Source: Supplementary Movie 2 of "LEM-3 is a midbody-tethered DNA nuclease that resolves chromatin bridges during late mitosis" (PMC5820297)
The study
The authors film early C. elegans embryos, tag the DNA nuclease LEM-3 with a fluorescent protein, and test what it does when cells divide, with and without treatments that disturb DNA replication or chromosome structure.

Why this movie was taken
It is part of the description of where LEM-3 is during division. Green should be YFP-LEM-3. The file label says red is mCherry-ZEN-4, a centralspindlin motor protein, and names no treatment. This is unsure: the red shapes in the first and last frames look more like chromatin, as in the paper's mCherry-H2B (histone) strain. The file may have been swapped with a neighbouring movie, possibly Movie 3 (YFP-LEM-3 after RNAi against mcm-7, a replicative helicase subunit), so marker and treatment are not certain. Single panel, spinning-disk confocal; the methods give one image every 10 s. No clock or scale bar is visible in the first and last frames.

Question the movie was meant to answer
Where and when, if at all, does LEM-3 signal gather during division, and how does its position compare with the red marker?

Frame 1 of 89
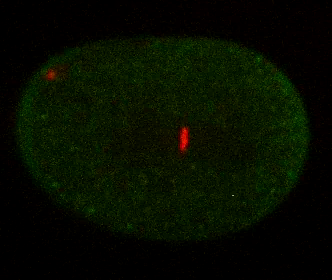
This is a one-cell C. elegans embryo at metaphase, with its chromosomes aligned before the first division. Spindle microtubules normally hold sister chromatids in tension until cohesin is cleaved, then the chromatids separate, a furrow cuts between them and the central spindle is compacted into a midbody. LEM-3 is a nuclease known from other work to act late in division on DNA that still links the daughters. The experiment asks whether and when YFP-LEM-3 gathers there.

The second marker labels a compact bar perpendicular to the long axis, as expected of a metaphase plate, and a spot at the periphery near one end, probably a polar body. Both fit histone-labelled chromatin better than ZEN-4, which in other work concentrates on the central spindle after anaphase begins; I will read it provisionally as chromatin. If the spot marks the anterior, the plate already sits slightly posterior, consistent with the asymmetric pulling that makes the first division unequal.

YFP-LEM-3 is spread through the cytoplasm, somewhat stronger near the two ends, and shows no enrichment on the plate. The dimmer zone flanking the plate is probably the spindle, which excludes yolk granules and perhaps LEM-3. No furrow has formed, and nothing here reveals whether replication was disturbed.

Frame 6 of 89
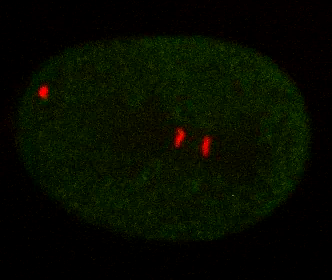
The embryo has entered anaphase: its sister chromatids have lost cohesion and are moving apart. The plate holds for the first 20 s or so, then splits along its whole width within one imaging step and opens into two parallel sets, as expected when separase cleaves cohesin on all chromosomes together. That behaviour makes the second marker almost certainly chromatin, since ZEN-4 would gather between the sets rather than travel with them.

The posterior set moves much farther than the anterior one, and the axis joining them tilts one way, then the other. This fits the spindle rocking and posterior displacement known in this division, where dynein at the posterior cortex pulls harder on astral microtubules.

No chromatin bridge is visible between the sets, so gross failure to separate is unlikely, though a thin DNA link could escape detection. YFP-LEM-3 remains diffuse, with no accumulation in the gap, and no furrow has formed. Chromatid separation alone therefore does not visibly recruit it.

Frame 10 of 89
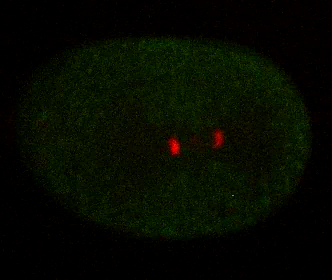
The embryo continues through anaphase, pulling its chromatid sets apart while the spindle rocks, and probably starts to build its central spindle between them. Over about 40 s the gap grows by roughly 60%, and the posterior set again covers more of the distance. In this embryo, anaphase B is known to dominate separation, as cortical dynein draws the spindle poles outward, so the chromatids are probably being carried with their poles.

The axis joining the sets levels, tilts again, then swings the opposite way within the last 10 s step. Such reversals fit astral microtubules being captured and released by opposing cortical pullers.

A faint second-marker haze lies midway between the sets in every one of these frames, at about twice the level found the same distance outside either set. It is diffuse and never forms a strand joining the two, so it fits ZEN-4 gathering on overlapping midzone microtubules better than a DNA bridge, and suggests that ZEN-4 and chromatin are both labelled. Fine trailing DNA cannot be excluded.

YFP-LEM-3 stays diffuse, dimmest around the presumed spindle poles and asters, with no midzone focus. No furrow has formed, so the midzone forms before any visible LEM-3 recruitment.

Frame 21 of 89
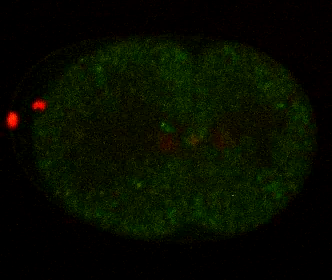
The embryo moves from late anaphase into telophase and starts cytokinesis. A furrow begins on one side about 40 s after the last note, then on the other, and cuts in between the chromatid sets; it is still shallow. Central-spindle and astral signals are known to direct RhoA and actomyosin there. Chromatid separation slows to a near stop, while the sets change from compact bars to larger, dimmer, rounder masses, as expected for decondensing chromatin in re-forming nuclei.

The faint second-marker haze between the sets persists throughout, then strengthens and tightens in the last 20 s into a small focus midway between the nuclei, as expected of ZEN-4 on a compacting central spindle; a finished midbody should not exist yet. The focus carries a little LEM-3-channel signal, the first hint of YFP-LEM-3 there. Other LEM-3 puncta appear too, one beside the anterior nucleus, so one frame proves little. The polar bodies brighten abruptly as the nuclei fade, suggesting a focus shift, so these puncta may not be new.

From about 20 s into this interval, one and then two small second-marker spots lie within the outline of the anterior cytoplasm, far from the spindle. They could be polar-body or other stray chromatin inside the cell, or a polar body lying over it. They are present before the furrow, so they are unlikely to have been left behind by this anaphase.

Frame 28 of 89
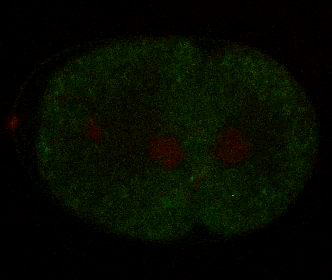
The embryo gathers YFP-LEM-3 at the division midzone as its nuclei re-form. The focus first suspected between the nuclei is now convincing: after one blurred frame it stays sharp for about 40 s, with LEM-3 and the second marker overlapping. It drifts off the line joining the nuclei toward one furrow, as expected if furrowing is lopsided and carries the central spindle to one side, probably as it compacts into a midbody. The visible notches remain shallow, though closely pressed membranes would not show.

No strand joins the focus to either nucleus, and it grew out of the haze seen between the sets in anaphase, so it resembles ZEN-4 more than a DNA bridge. Both ZEN-4 and histone are probably labelled, though trapped DNA remains possible. Its fading in the last frame coincides with polar-body dimming, so it has probably left the focal plane.

The nuclei expand into rounder masses, consistent with import and decondensation, without LEM-3 enrichment. A faint second-marker spot lies in the anterior cytoplasm. In one frame it is seen together with a polar body at the eggshell and another on the cell surface, so it is a third body, probably stray chromatin inside the cell.

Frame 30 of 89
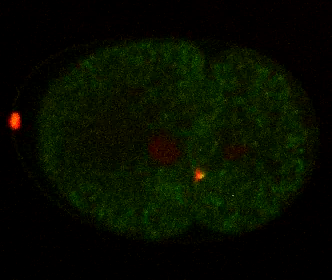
The embryo still holds YFP-LEM-3 at the division midzone, and the focus is now compact and bright between the nuclei, off to one side of the line joining them. Its return alongside the sharply brightening polar body supports my view that it had only left the focal plane. It brightens further in the last 10 s, perhaps because the central spindle is compacting toward a midbody, but focus could also explain this.

LEM-3 and the second marker overlap incompletely: LEM-3 is strongest on the posterior side of the focus. The polar body also gains some signal in the LEM-3 channel, so bleed-through is possible, but that offset argues against bleed-through alone. ZEN-4 at the midzone still fits better than a DNA bridge, as no strand reaches either nucleus.

One furrow deepens modestly, but separation is not visibly complete. The anterior nucleus is rounder; the posterior one's apparent shrinkage and the anterior cytoplasmic spot's loss are probably focal.

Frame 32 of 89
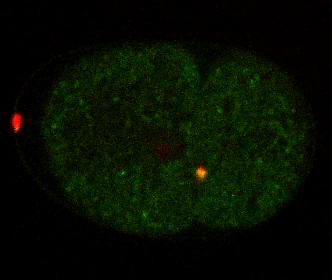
The embryo keeps YFP-LEM-3 at the division midzone, and the LEM-3 share of the focus seems to rise as the focus rounds up over these 20 s. The polar body's LEM-3-channel signal falls while its second-marker signal stays strong. Simple bleed-through should raise or lower both together, so this supports real LEM-3 at the midzone. Compaction of the central spindle toward a midbody could concentrate it, though focal drift may contribute.

I relied too much on the offset between markers: it now points toward the nearer furrow, and the polar body shows a similar shift, so movement between channel exposures could explain it.

The opposite furrow deepens only slightly, and complete separation is still not visible. The posterior nucleus disappears and the anterior one shrinks and dims, probably because they are leaving the focal plane, since neither is expected to lose its chromatin. No strand joins the focus to a nucleus, but with the nuclei out of focus a DNA link would be hard to see.

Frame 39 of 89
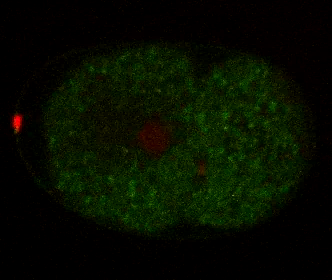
The embryo keeps YFP-LEM-3 at the division midzone for about 60 s, then nearly all of the focus disappears within one 10 s step. Both markers fall together, leaving a faint second-marker trace, while the cytoplasm looks grainier and the polar body slimmer. The focus has therefore probably slipped out of the focal plane; true dispersal or removal cannot be excluded. LEM-3's share of the focus dips, recovers, then is lower for the last two bright frames, too uneven to show LEM-3 leaving first, and it weakens my earlier case for progressive enrichment.

The anterior nucleus returns as a larger, round, evenly filled mass, confirming that its earlier dimming was focal, and then holds its size. LEM-3 does not accumulate inside it. The large LEM-3-poor zone on its anterior side is probably the centrosome and aster, which exclude yolk. The posterior nucleus stays out of view. The furrow notches barely deepen, so these frames cannot establish that cytokinesis is complete.

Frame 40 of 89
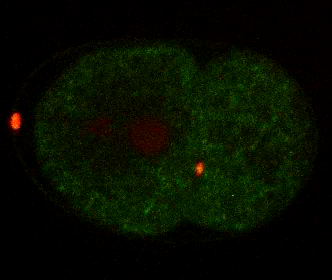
The embryo has kept its midzone structure: within one 10 s step, the focus returns at almost the same place between the daughters, bright in both markers. The polar body also brightens and the anterior nucleus looks broader, so the earlier loss was almost certainly focal, and dispersal or removal of LEM-3 is now unlikely. A compact body that persists this long on the division plane fits a central spindle condensing into a midbody.

YFP-LEM-3 coincides with the second marker, most strongly in the middle of the focus. In this frame its LEM-3 share is no larger than the polar body's, so this frame alone cannot separate LEM-3 from bleed-through; the earlier brighter frames, in which the body's share exceeded the polar body's, remain the better evidence.

The faint patch in the anterior cytoplasm reappears within the presumed aster, so it is probably a real structure at this depth, most likely the stray chromatin seen there before. The nucleus still lacks visible LEM-3 enrichment, and no strand joins it to the focus. The furrow notches look sharper, but completed separation cannot be seen.

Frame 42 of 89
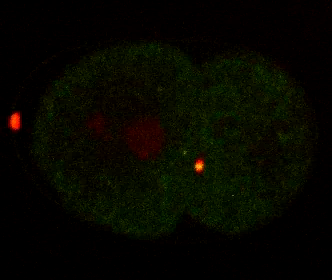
The embryo keeps YFP-LEM-3 concentrated in the compact body on the division plane, with the second marker, so the structure is stable rather than dispersing. LEM-3 signal there more than doubles in the first 10 s while the polar body's hardly changes, which again argues against simple bleed-through, although focus could contribute. In the last frame the LEM-3 channel dims by about a quarter to a third everywhere, in the body, cytoplasm and polar body alike, while the second marker holds. That is an exposure or illumination change, so it says nothing about LEM-3 leaving the body or the cytoplasm.

A small LEM-3 punctum appears between the anterior nucleus and the focus and persists, fainter, for one more frame. It could be a granule, and nothing joins it to either structure, so it does not show a DNA bridge.

The nucleus turns from round to angular in the last frame, possibly from movement or cytoskeletal pulling. The furrow nearer the focus sharpens and deepens modestly, so constriction may be continuing there, but complete separation remains unproven.

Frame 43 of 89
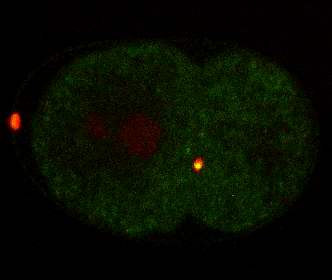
The embryo keeps YFP-LEM-3 in the compact midzone body, with no sign of new recruitment or loss. Its LEM-3 signal rises by about 40% in this 10 s step, but the polar body's rises by the same fraction and the cytoplasm's by more, so the whole channel has recovered from the dimming one frame earlier. Relative to the cytoplasm, the body holds about as much LEM-3 as before, and the matched change cannot be used for or against bleed-through.

LEM-3 is strongest on the side of the body toward the nearer furrow, while the second marker extends further the other way. Movement between channel exposures could produce that offset.

The small LEM-3 punctum near the body persists and a second faint one appears near the division plane. They could be granules or LEM-3 on the new cell boundary, but no strand links them to the anterior nucleus. The furrows hold their depth, so completion of cytokinesis remains unresolved.

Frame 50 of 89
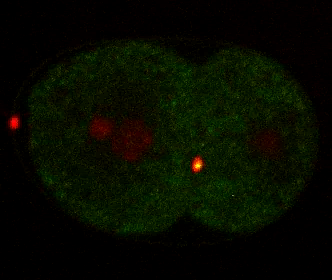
The embryo keeps YFP-LEM-3 in the midzone body for another 70 s, while the anterior nucleus shifts away from the division plane. LEM-3's share of the body drops for about 30 s, recovers, dips once and returns; the second marker also weakens during the long drop, so the swings are probably focal rather than cycles of release and recruitment. At the end the body and the polar body are similarly bright in the second marker, yet the body has roughly ten times the LEM-3-channel signal. That is the clearest evidence so far that LEM-3 there is real and not bleed-through.

The anterior nucleus moves until it nearly touches the anterior spot, perhaps drawn toward its centrosome by dynein. The spot becomes compact and brighter than the nucleus, more like enclosed chromatin than haze: a micronucleus or retained polar-body DNA are possibilities. A depth change could explain the brightening, since the posterior nucleus also comes back into view. Neither nucleus nor the spot gathers LEM-3.

The small LEM-3 punctum disappears, so it was probably transient or mobile. The furrow notches barely change, and no DNA strand reaches the body.

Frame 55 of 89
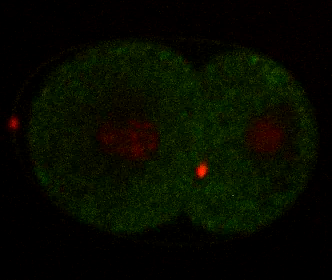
The embryo seems to be losing YFP-LEM-3 from the midzone body while the second marker stays. The body's LEM-3 share falls stepwise, mostly in the first 30 s, and does not recover. Cytoplasmic LEM-3 shows no comparable loss, so bleaching or overall dimming explains it poorly; release or turnover of LEM-3 is more likely. Earlier dips reversed, however, so later frames must confirm this. The body also creeps slightly posteriorly and toward the nearer furrow, perhaps as the boundary between daughters reshapes; internalisation cannot be judged.

The anterior nucleus meets the anterior spot and their outlines merge by the end. Overlap in depth or two lobes of one nucleus could look the same as fusion. Its chromatin turns patchy in the last 20 s while the posterior nucleus stays smooth, possibly early condensation: AB is known to enter mitosis before P1. The posterior nucleus brightens as the polar body dims, so focus probably contributes there. No DNA strand reaches the body.

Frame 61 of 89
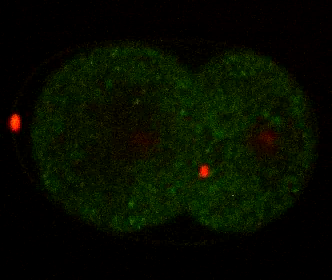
The embryo retains the midzone body through this minute, but little YFP-LEM-3 remains that can be told apart from background. The body stays compact and strong in the second marker, with no sustained LEM-3 recovery, which supports the loss proposed in my last note. When the polar body is brightest it shows a similar weak LEM-3-channel signal, so what remains in the body could be bleed-through. LEM-3 therefore probably leaves or turns over before the midbody remnant is dismantled.

In the anterior cell, the chromatin-bearing nucleus and its smaller neighbour become separate again, with a clear gap about 40 s in. My suggestion that they might have fused now looks wrong; a separate micronucleus or a lobed nucleus fits better. Their chromatin stays patchy, but no discrete chromosomes appear, so mitotic entry remains unproven.

Both anterior masses fade in the last 10 s as the polar body brightens, pointing to a focus change, which could also bring the new cytoplasmic LEM-3 puncta into view. No strand links the body to either nucleus.

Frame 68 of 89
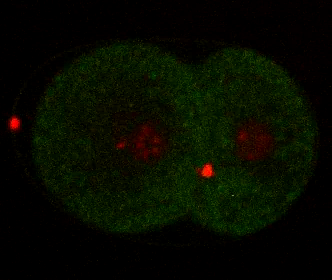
The two daughters are probably entering prophase, with AB ahead of P1. AB's smooth chromatin resolves within about 40 s into several discrete clumps, clearest at the end, as expected when condensin compacts chromosomes. P1's chromatin becomes mildly patchy. This strengthens my earlier suggestion of condensation, though the nuclei's initial brightening is probably focal. The small mass beside AB's nucleus stays separate and compact, still favouring a micronucleus or retained polar-body DNA.

P1's nucleus moves anteriorly, toward the boundary with AB, while the polar body stays put. In other work, the P1 nucleus–centrosome complex moves this way as it rotates, pulled by dynein, so the same may be starting here; the centrosomes are not visible.

The midzone body regains no clear YFP-LEM-3, consistent with lasting loss. Midway through, it grows short second-marker projections and becomes irregular. They could be ZEN-4-bearing remnant material being remodelled, or trapped DNA condensing alongside the nuclei; none reaches a nucleus.

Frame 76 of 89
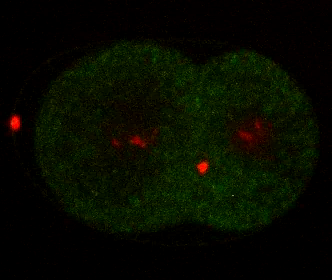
AB is probably passing through nuclear envelope breakdown into prometaphase, while P1 stays in prophase. AB's condensed clumps draw together over about 40 s, then lose the surrounding nuclear haze and remain as a few compact pieces. Loss of haze fits unbound histone escaping once the envelope becomes permeable. A focus change may hide some chromosomes, but P1 keeps its haze, and the polar body is about as bright now as when AB still had its own. P1's chromatin meanwhile resolves into clearer clumps. This supports the AB-first timing known from other work.

AB's small mass remains separate, so it has not visibly joined the main chromosomes.

YFP-LEM-3 gathers neither on the condensing chromosomes nor again at the midzone body. That body's projections do not persist, weakening my trapped-DNA-condensation idea; its brief dimming with a small satellite is probably focal. In the last 30 s it shifts slightly toward AB, perhaps moved by the cell boundary or cortical flow.

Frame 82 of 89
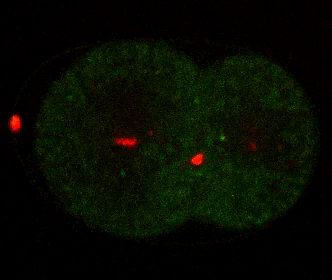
AB has reached metaphase while P1 is probably undergoing nuclear envelope breakdown. Within about 30 s, AB's condensed pieces join into one straight bar lying along the embryo's long axis, with LEM-3-poor zones on its two broad sides. That implies a transverse spindle, as known for AB. The small mass on the anterior side becomes part of the bar, so I was too quick to call it separate: it may be a lobe or micronucleus whose chromosomes attach to the spindle, although overlap in depth is possible. A faint speck on the posterior side stays off the plate.

P1 loses its nuclear haze over the last 30 s, leaving two chromatin pieces set across the long axis. Its LEM-3-poor zone elongates along that axis, fitting a rotated, longitudinal spindle.

YFP-LEM-3 does not gather on either set of chromosomes or return clearly to the midzone body, which elongates and shifts toward AB. A LEM-3 punctum lacking second-marker signal appears between P1's chromatin and the cell boundary and mostly persists, its identity unknown.

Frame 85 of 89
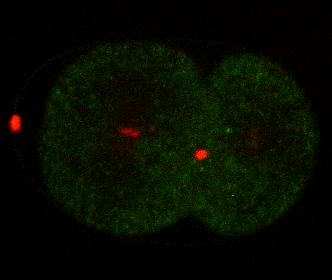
AB is probably starting anaphase. Its bar blurs toward one broad face over the first 20 s, then in the last 10 s the sharp set steps about 1.5 µm (taking the embryo as 50 µm long) toward the opposite LEM-3-poor zone, leaving a faint, diffuse second-marker patch on the face behind it. That patch, about twice background where there was none at metaphase, is probably the sister set lying out of focus because the spindle tilts in depth, perhaps with ZEN-4 on a new central spindle. A whole plate tilting is the alternative, since only one set is sharp. The posterior speck stays off the bar but follows its shift, so it may be an unaligned chromosome or fragment in the same spindle.

The notches between the daughters deepen and AB draws back from the anterior eggshell. Cortical tension, which rounds mitotic cells, would probably do this.

P1's chromatin fades to a weak, variable patch while the polar body stays bright. It has probably left the focal plane, so alignment cannot be judged.

YFP-LEM-3 does not return clearly to the midzone body or gather on AB's chromosomes. The body rounds up and drifts back posteriorly, so its earlier elongation and shift toward AB were transient. The P1 LEM-3 punctum disappears, and a weaker one appears nearby.

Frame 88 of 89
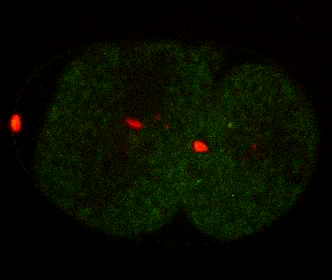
AB is probably moving through anaphase while its spindle skews. The sharp chromosome set travels further toward one pole, tilts and shortens, and the diffuse second-marker patch stays behind, roughly 3 µm away and spreading back toward the sharp set. This fits a sister set out of focus with ZEN-4 perhaps on the midzone between them, although the two cannot be told apart. The LEM-3-poor zones spread on either side, one shifting posteriorly and the other anteriorly. AB's cortex follows: one boundary notch moves posteriorly, the opposite one anteriorly, and AB bulges over P1 on the first side. In other work, chiral actomyosin flows skew AB's spindle during anaphase (PMC7394549), and the daughter displaced posteriorly becomes ABp. This is probably its start.

The posterior speck resolves into two in the last 10 s and keeps pace with the sharp set. P1's chromatin remains too weak to stage.

YFP-LEM-3 gathers neither on AB's chromosomes nor clearly at the persistent midzone body. The body, chromosome set and P1 punctum shift sideways together while the polar body stays put, suggesting that part of the motion is whole-cell movement. The LEM-3 punctum persists but varies, its identity still unknown.

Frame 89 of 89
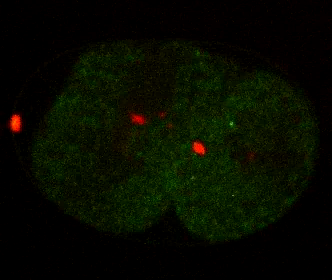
AB keeps skewing within the eggshell, probably in anaphase. The notch between AB and P1 moves anteriorly on one side, while on the other AB spreads further over P1 and that notch becomes shallower. AB's sharp chromosome set shifts again toward that bulging side and slightly posteriorly, and the diffuse patch now reaches about 4-5 µm behind it, the widest separation seen. No furrow cuts AB, so the movie ends before its cytokinesis. Both specks persist and travel with the sharp set, supporting two separate chromatin pieces linked to that spindle. The midzone body barely moves and only turns slightly, so the skew now involves more than whole-cell movement. P1 cannot be staged.

YFP-LEM-3 is absent from AB's chromosomes and not above possible bleed-through at the body; the P1 punctum remains unexplained. Overall, LEM-3 gathered between the daughters as the furrow formed, overlapped the second marker for roughly five minutes, then declined while that marker persisted. The body is most likely a ZEN-4-bearing midbody and its remnant, because it grew from midzone signal present since anaphase and never showed a strand to either nucleus. No sign of disturbed replication was seen, but nothing here tests it directly.

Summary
The one-cell embryo divides unequally and its daughters enter their next mitosis (times assume 10 s per frame). It starts in metaphase, and sister chromatids separate from 0:30. The spindle rocks as the posterior set travels farther, fitting the stronger posterior cortical pulling known from other work. From about 1:00 a faint second-marker haze lies between the sets, probably ZEN-4 on the central spindle. Furrowing begins near 2:10, and the nuclei re-form while the haze condenses into a compact body, probably a midbody. YFP-LEM-3, diffuse until then, is suspected in this body at 3:20 and clear from 3:40. It remains, with focal fluctuations, until about 8:10, then falls within roughly 30 s and cannot be told from background by 9:00. The second marker stays in the body to the end (14:40). AB shows discrete condensed chromosomes by 11:10, probably loses its nuclear envelope at 12:00, is at metaphase by about 13:00 and probably enters anaphase near 13:50, its spindle skewing inside the eggshell. P1 probably loses its envelope around 13:20.

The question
The movie answers most of it. YFP-LEM-3 gathers in one compact body on the division plane between the re-forming nuclei, from about frame 21 (clear by 23) to about frame 52. It shows no enrichment on metaphase or anaphase chromosomes (frames 1–10) or inside nuclei. The second marker reaches the midzone first (frame 7 onward), overlaps LEM-3 in the body (frames 30 and 43), and outlasts it (frame 55 onward). Bleed-through does not explain LEM-3 there: at frame 50 the body and polar body match in the second marker, but the body has about ten times the LEM-3 signal. The marker labels chromatin and the midzone. In the study's movie of YFP-LEM-3 with histone alone, LEM-3 forms the same spot with no histone signal under it, and its mcm-7(RNAi) movie shows trapped DNA as clear strands, absent here. So this is most likely LEM-3 with ZEN-4 at the midbody, as labelled, in a strain that also marks histone, with no sign of treatment. Completed cytokinesis was never visible.

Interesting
1. LEM-3 leaves the body minutes before the second marker does. LEM-3 may act in a limited window and then be released or degraded. In other work this midbody is engulfed only about 7 min after the four-cell stage (PMC5087666), so quenching of YFP inside a phagosome is an unlikely cause. In the histone-labelled movie LEM-3 stayed visible longer, to about 13:00 in AB prophase, so the timing varies. I am confident of the loss, not its cause. Photobleaching recovery and z-stacks would test it.

2. AB carries a small chromatin mass that condenses with its nucleus and joins its metaphase plate (frames 43, 68, 79), and two specks lie beside its chromosomes at the end (frame 89). Similar spots were already in the anterior cytoplasm about 1:50 into the movie, before the furrow. If they are the same chromatin, retained polar-body or meiotic DNA fits better than loss during the first anaphase. Confidence is moderate. Filming from meiosis with envelope and kinetochore markers would test it.

3. P1 follows AB through envelope breakdown by only about 60–90 s, against about 2.5 min in the histone-labelled movie with no named treatment and roughly 2 min between the two divisions in other work (PMC7859328). The replication checkpoint delays P1 more than AB, so a strong checkpoint response looks unlikely. Confidence is low, because focus affects P1 staging. Comparing control and mcm-7(RNAi) embryos, with and without CHK-1, would test it.

